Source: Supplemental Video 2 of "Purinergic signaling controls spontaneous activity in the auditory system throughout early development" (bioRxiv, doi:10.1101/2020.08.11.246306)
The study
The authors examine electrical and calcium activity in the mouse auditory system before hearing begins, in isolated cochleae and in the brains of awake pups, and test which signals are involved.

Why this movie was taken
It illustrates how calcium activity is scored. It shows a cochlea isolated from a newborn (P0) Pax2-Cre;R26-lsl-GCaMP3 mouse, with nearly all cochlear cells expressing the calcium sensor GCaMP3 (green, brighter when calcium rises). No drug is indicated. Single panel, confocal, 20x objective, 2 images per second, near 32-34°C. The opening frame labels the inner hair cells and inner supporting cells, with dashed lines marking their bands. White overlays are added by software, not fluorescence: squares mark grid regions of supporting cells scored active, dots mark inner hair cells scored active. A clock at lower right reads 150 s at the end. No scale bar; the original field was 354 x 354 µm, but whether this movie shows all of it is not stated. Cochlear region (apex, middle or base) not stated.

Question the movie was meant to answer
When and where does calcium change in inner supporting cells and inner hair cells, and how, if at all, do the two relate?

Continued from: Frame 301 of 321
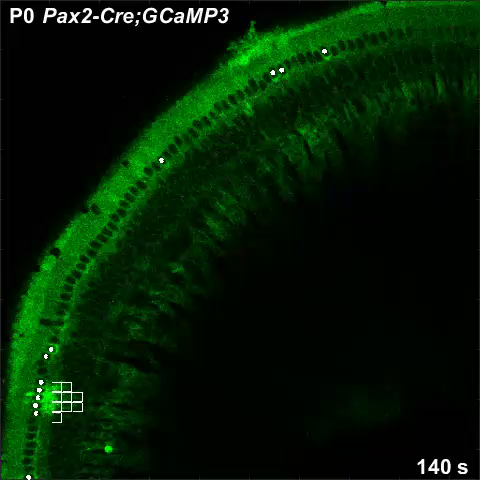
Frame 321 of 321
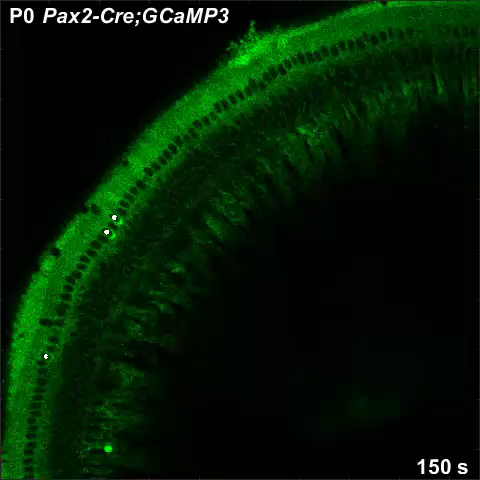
The supporting cells complete one last coupled event and then mostly rest, while a few inner hair cells keep firing. At 141 s the new focus has doubled to about 16 squares with several radial stripes, and a nearly continuous hair-cell run of more than 20 cells extends far beyond it on both sides. By 143 s the stripes are gone and hair-cell firing is patchy. Several squares nearest the hair cells have switched off while others appear farther along the band, suggesting a wave with recovery behind it. No scored focus remains at 145 s.

One or two supporting cells against the row then brighten from 145.5 to 148 s without being scored, and a single hair cell beside them is scored about a second after they do. So even a rise this small may excite a hair cell, and scoring misses it.

Two hair cells at the run's far end, scored at 141 s, are active again together from 146 to 150 s, with bright inner crescents while the supporting cells beside them stay at rest. Sustained intrinsic firing is likely, though lingering potassium, or spread from the small patch a few cells away, is possible.

The movie therefore shows recurrent but conditional coupling alongside apparently independent hair-cell activity; without blockers, it cannot identify the messenger.

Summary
In this newborn cochlea, inner supporting cells produce brief local calcium rises, and neighbouring inner hair cells usually raise calcium with them. In other work on prehearing cochleae, ATP released by supporting cells triggers store calcium release through P2RY1, chloride-channel opening and potassium efflux that depolarizes hair cells [PMC7015667]. This movie fits that chain but does not test it.

The first shared event ran from 4 to 9 s and recruited about 30 hair cells around its focus. A focus at 12–15 s recruited almost none; one at 16–22 s recruited about 15. From 35 to 44 s, several foci overlapped and scored hair cells peaked near 59 at 41 s. After a pause of about 18 s, events followed at 63–66, 71–75, 81–86, 99–102, 105–110, 112–115, 120–123 and 124–127 s, with scored hair cells peaking between 6 and 33. Strong events beginning at 134 and 139 s coincided with about 44 and 34 scored hair cells, the last focus ending by 145 s. Foci arose at different sites, and some spread before recovering. Between them, a few hair cells stayed active without a scored focus, including at 29, 132 and 150 s.

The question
The movie answers the question partly. It shows when and where both cell types raise calcium, and that they often do so together: hair cells beside an effective focus join within about a second, and their activity often extends beyond it (frames 32–40, 99–111, 291–301, 321). The relation is conditional: the 12 s focus and one of the two 112 s groups recruited almost no hair cells, and hair cells also fire without a scored focus (frames 80, 286, 321). Order is only partly resolved. Supporting cells are scored 0.5–1 s first at 16 s and 63 s, and both together at 4, 81 and 134 s. Where hair cells are scored first at 99, 105 and 120 s, unscored GCaMP3 is already rising beside the row. A hair cell near the 72 s focus clearly fired earlier. Causation and messenger cannot be established without blockers.

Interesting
1. During strong events, GCaMP3 rises around hair cells and often in radial stripes across their outer side, outside the scored squares; at 99 s it does so half a second before the first square. Small patches at 140 and 146 s are never scored. Inner phalangeal and pillar cells may carry signals beyond Kölliker's organ. The rise is clear, the cell identity only probable. Cell-type-specific GCaMP could test it.

2. Hair-cell pairs or trios stay active together for seconds with bright inner crescents while supporting cells beside them stay at rest (130–133 s, 146–150 s). This could be intrinsic firing, as hair cells show without supporting-cell calcium signals elsewhere [PMC5242392], or lingering potassium. Confidence is moderate. In the authors' companion movie of apparently the same cochlea, supporting-cell foci stop after the P2RY1 blocker MRS2500 while scattered hair-cell crescents continue. P2RY1 block also lets potassium build up [PMC7015667], so Cav1.3 block and local potassium imaging would be better tests.

3. Recruitment seems to depend on the calcium rise reaching the hair-cell row. Beside the row GCaMP3 rose by about a quarter or less in the four foci that recruited no more than two nearby hair cells (12, 35 before other foci joined, one at 112, and 124 s), but by about 50–210% in the others. Local potassium release close to the hair cells may set the response. Confidence is moderate, because strips beside the row include hair-cell bases and the 12 s images are heavily smoothed; supporting cells just inward show the same trend. In live prehearing mice only about a third of waves starting near the hair cells reach them and synchronize their calcium signals [PMC11695946]. Uncaging IP3 in supporting cells at set distances from the row would test it.

